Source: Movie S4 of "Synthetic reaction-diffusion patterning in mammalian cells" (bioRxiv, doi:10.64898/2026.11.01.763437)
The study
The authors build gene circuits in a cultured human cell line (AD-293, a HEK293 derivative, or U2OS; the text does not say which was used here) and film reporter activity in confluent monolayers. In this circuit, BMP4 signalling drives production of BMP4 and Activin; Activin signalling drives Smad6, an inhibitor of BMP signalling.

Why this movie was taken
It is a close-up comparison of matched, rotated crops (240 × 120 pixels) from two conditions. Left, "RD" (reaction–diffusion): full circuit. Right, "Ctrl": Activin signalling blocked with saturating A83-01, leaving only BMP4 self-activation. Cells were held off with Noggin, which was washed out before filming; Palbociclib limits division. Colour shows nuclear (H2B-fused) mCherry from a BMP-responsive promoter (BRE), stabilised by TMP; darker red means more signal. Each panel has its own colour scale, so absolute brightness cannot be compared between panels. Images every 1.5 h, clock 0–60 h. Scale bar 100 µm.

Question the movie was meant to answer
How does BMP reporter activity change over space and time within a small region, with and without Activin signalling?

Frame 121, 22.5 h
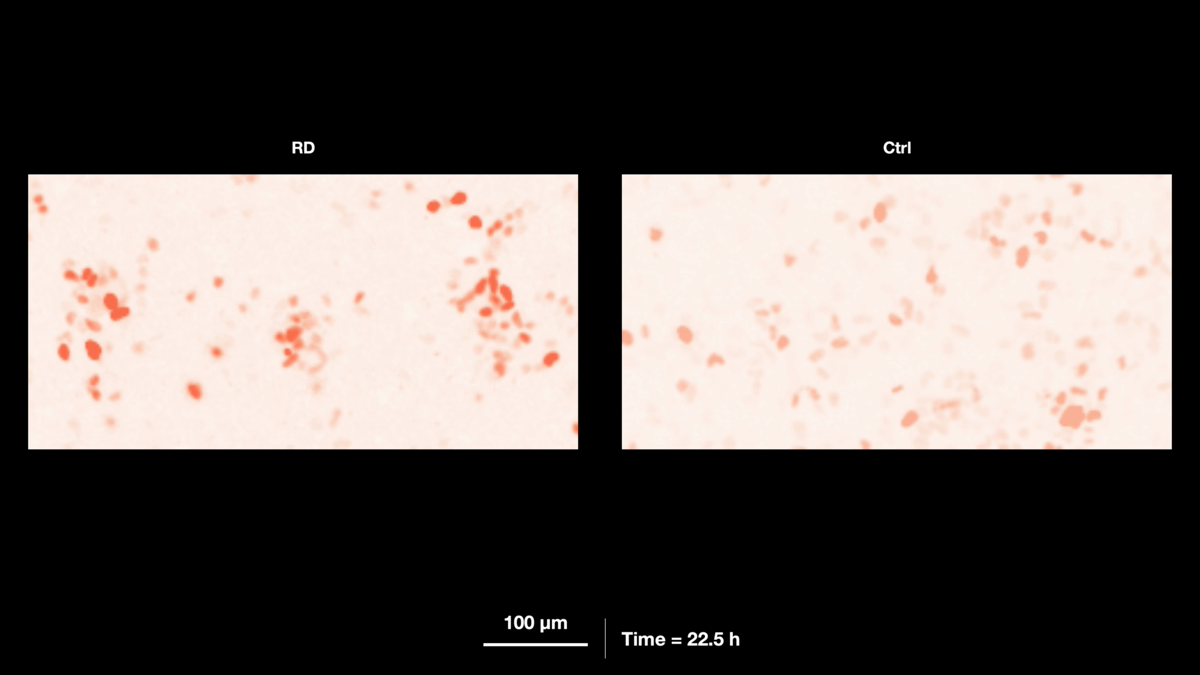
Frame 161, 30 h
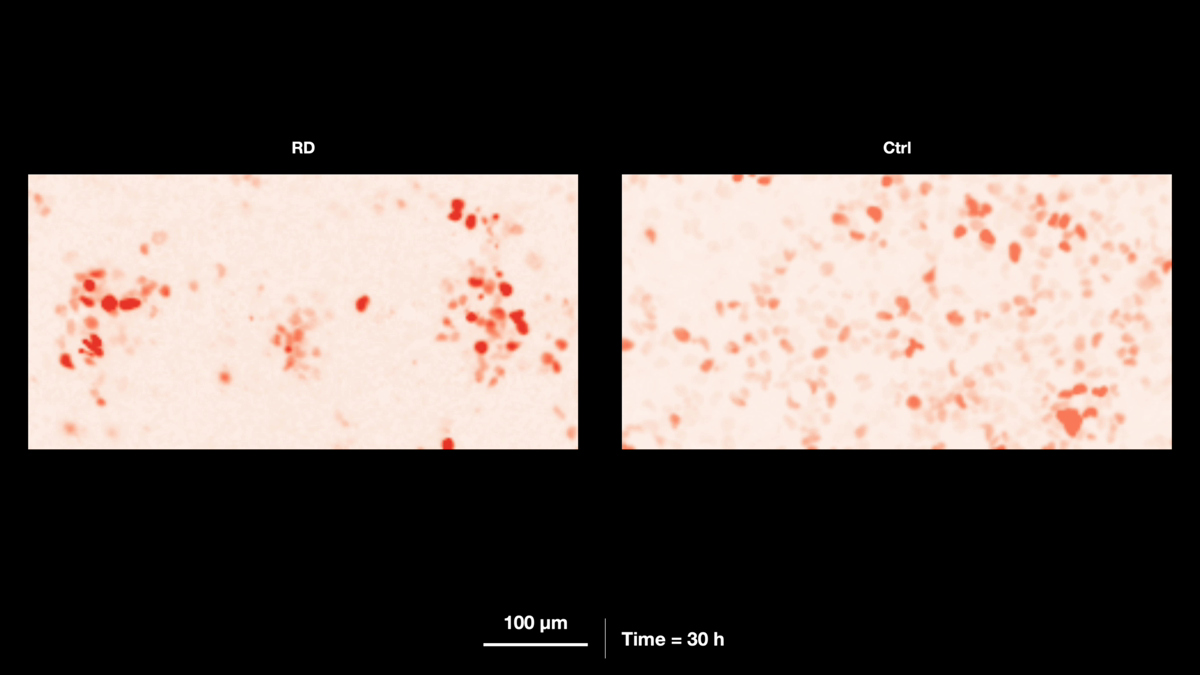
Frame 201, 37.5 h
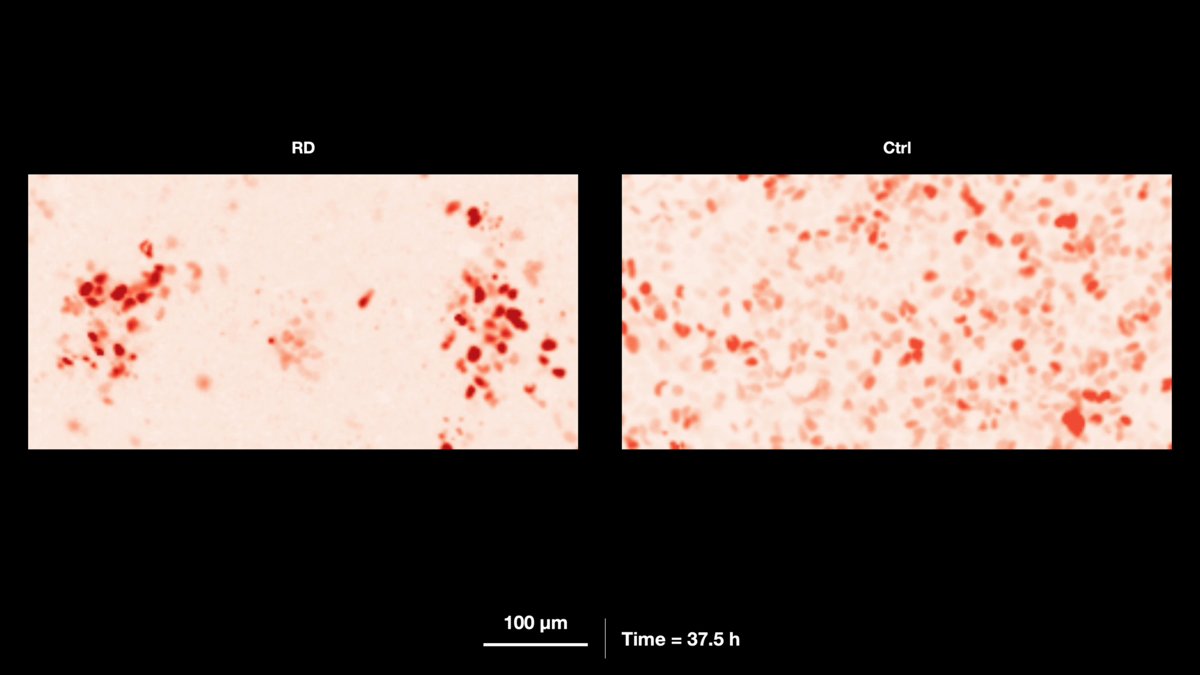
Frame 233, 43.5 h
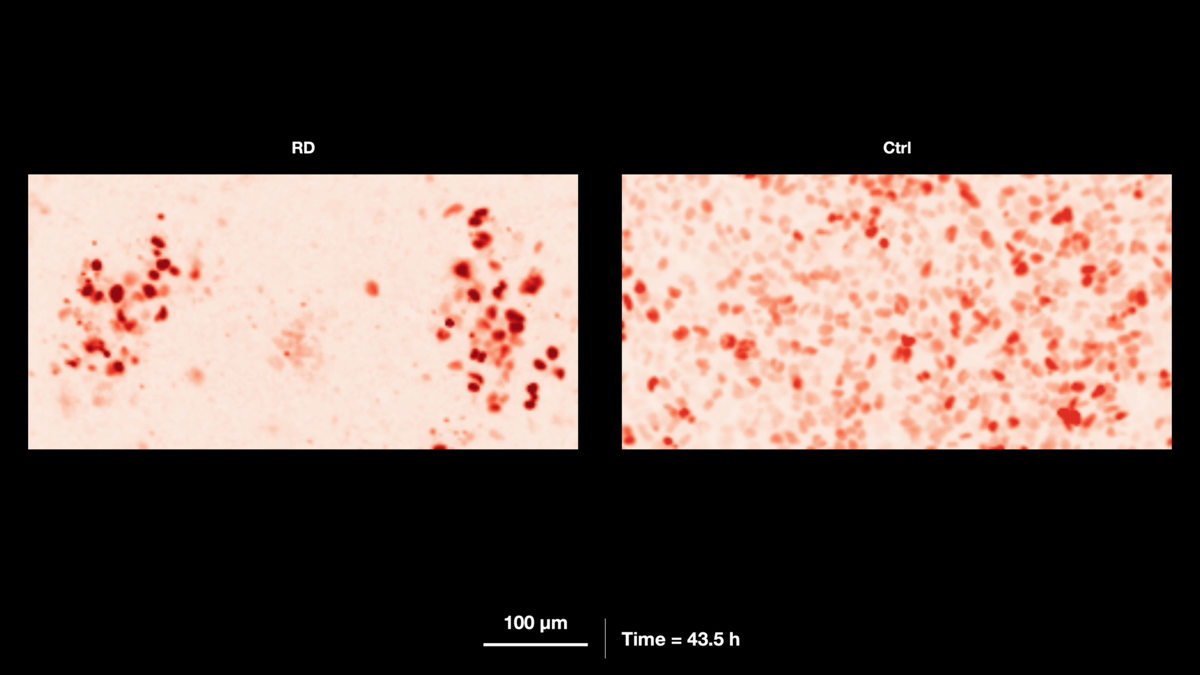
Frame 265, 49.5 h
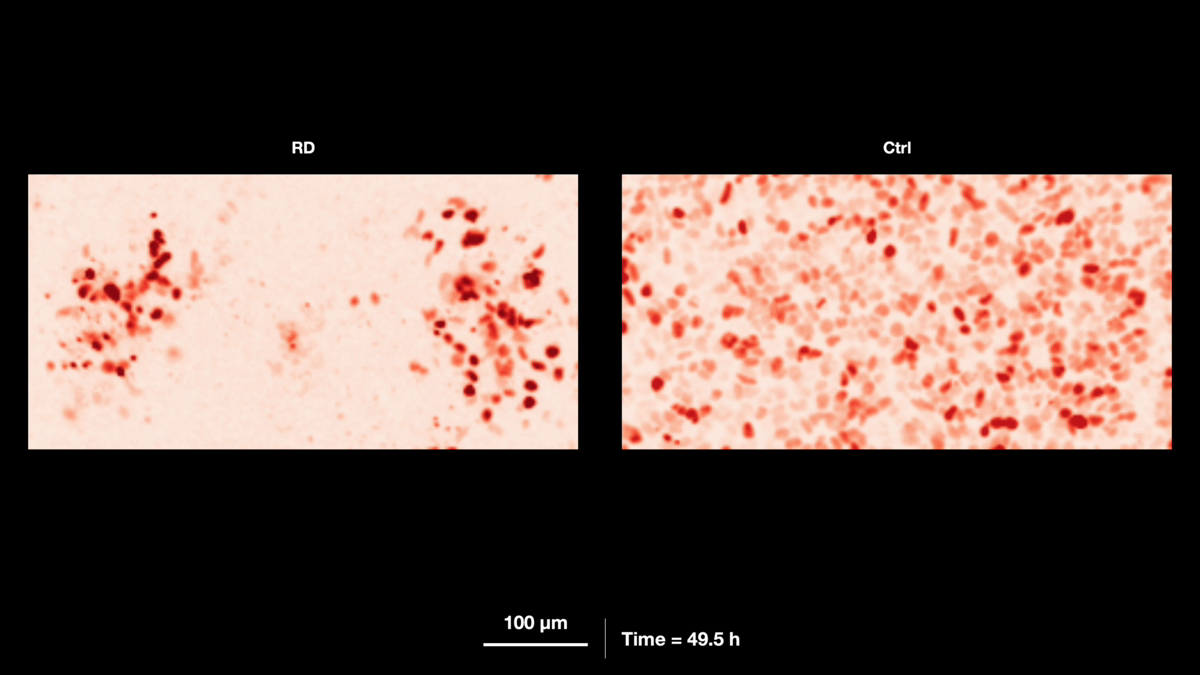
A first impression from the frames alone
Three early groups become two: the middle group fades while both outer groups strengthen. Frames: by 15 h three groups sit about 190 µm apart. From about 24 h the central one fades in place without dispersing, and the outer two strengthen. The surviving spacing is therefore roughly double the first. Inference: this looks like competition or coarsening between self-activating domains rather than the locking-in of one intrinsic wavelength. The loser is the smallest group, so it could be below a critical size or inhibited from both sides. The stabilised reporter means signalling probably fell hours before the visible fade. One case in a chosen crop.

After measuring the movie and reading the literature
Middle cell group fades while outer groups grow
In a self-organising sheet of engineered cells, a small early patch of signalling cells lights up between two larger patches and then fades while the larger two grow; the authors chose this region to show exactly that and count the loss of small patches in five movies.

The decisive test, removing a flanking group, cannot be run on these movies, and the nearest observational substitute came out against competition between neighbours. The observation itself stands.

In this circuit BMP4 switches on more BMP4 locally and, through Activin and Smad6, is inhibited more widely. Of three early patches of BMP-responsive nuclei the middle one is lost. It rises until about 25 h, then loses nearly half its background-subtracted signal by 43 h, while left and right gain about four- and five-fold in integrated signal from 15 to 60 h. It fades in place: 13-18 peaks stay countable to 42 h while their height halves, and a nearby nucleus stays sharp. A speck after 48 h could be a dying cell.

The display needs care. Frames appear clipped at a per-frame ceiling and background climbs almost nine-fold. Fixed-range Movie S1 contains the same crop and shows the central fall and the right-hand growth; the left group there stops growing at about 45 h.

In S1, 33 of 133 groups picked at 21 h fall below 0.7 of a start measured 3-6 h later, against 3 of 148 with Activin blocked. Similar contrasts hold at other start times. In the S3 crop 5 of 8 groups end near half of peak or less, against 0 of 9. This is one full-circuit and one control well. Milder decline is common in the control late (47 of 171 from 36 h), so the contrast holds for strong fading only.

What picks the loser? The central group was among the weakest. Starting signal predicts final signal (rho 0.32 at 15 h, 0.65 at 30 h), but fading itself not at 15 h and only weakly later. Neighbour influence and distance do not predict fading, and small isolated groups fade at least as often as small crowded ones. A weak effect could be missed at this resolution. So weakness is a partial predictor, and inhibition from both flanks is not shown. The doubled spacing is arithmetic in a chosen crop; my wavelength test was inconclusive.

The finding is not new. Fig. 2C iii shows this crop and the text says some domains regressed while others persisted. Fig. 2D and fig. S7 count the loss of small domains in five movies and its absence in controls, under the heading of coarsening; fig. S8 gives the final spacing. What remains is whether losers fail because of neighbours or because they are too weak in a shared inhibitor background; the raw movies could address it.

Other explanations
(a) Subcritical group failing by itself under its own or field-wide Activin, flanks not needed; overlaps with the explanation kept. For: neighbours do not predict loss. Mixed: central ARE was above field early (25 vs 11 at 18 h), then flat at 28 while the field reached 44, but was ordinary among groups (41st-53rd percentile), and ARE does not predict fading at 15 h (rho -0.06). Against: starting size does not predict fading at 15 h. S1 is compressed at 4.8 µm/px, so weak effects could be missed. About 0.45.
(b) Focus loss, drift or detachment. Against: a neighbouring nucleus stays sharp, peaks countable in place to 42 h. About 0.05.
(c) Cell death as main cause. The speck after 48 h may be a dying cell, but most fading comes earlier. No death marker; untested. About 0.1.
(d) Display artefact. Ceiling and background alter the size of the fade, but fixed-range S1 agrees. About 0.05.
(e) Regression to the mean after picking early peaks. Measuring start 3-6 h after selection left the RD/control contrast for strong fading; the control's steep rise still makes it an imperfect guard. Partial contributor to the well-wide counts.

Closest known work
Nearest: source preprint 10.64898/2026.11.01.763437 (opened): same crop, same observation, same competition/coarsening reading. Left as new: only a per-domain survival test, negative for neighbours, in one well. PMC6303393, synthetic Nodal/Lefty pattern in HEK293 (opened, passages): same short-range activator/long-range inhibitor logic and an irregular 'solitary pattern' dependent on initial conditions; passages read do not describe loss of a domain between two others. PMC7563139, review of competition vs coexistence (opened, passages): larger spots grow while smaller ones dissolve, through limited conserved protein within a cell rather than a secreted inhibitor. PMC5916526 and PMC8116050 (not opened, search abstracts only): competition among polarity clusters.

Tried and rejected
First S1 survival analysis without background subtraction found almost no fading; rejected because rising background hid it and the known central group was missed. After subtraction the central group reads end/peak 0.30, so the measure finds the visible case when placed on it; at 24 and 30 h automatic picking did not select it (nearest pick 104 and 159 µm away). Counting any decline below start was dropped as the main contrast because the control also shows it late (20 of 158 at 30 h, 47 of 171 at 36 h); fall below 0.7 of start is used. Autocorrelation over time: half-width grows 28 to 44 µm but the first minimum wanders over 260-532 µm and does not reproduce the paper's trough; inconclusive. ARE and nearest-neighbour distance as predictors: none at 15 h. Movie S8 not usable in red.

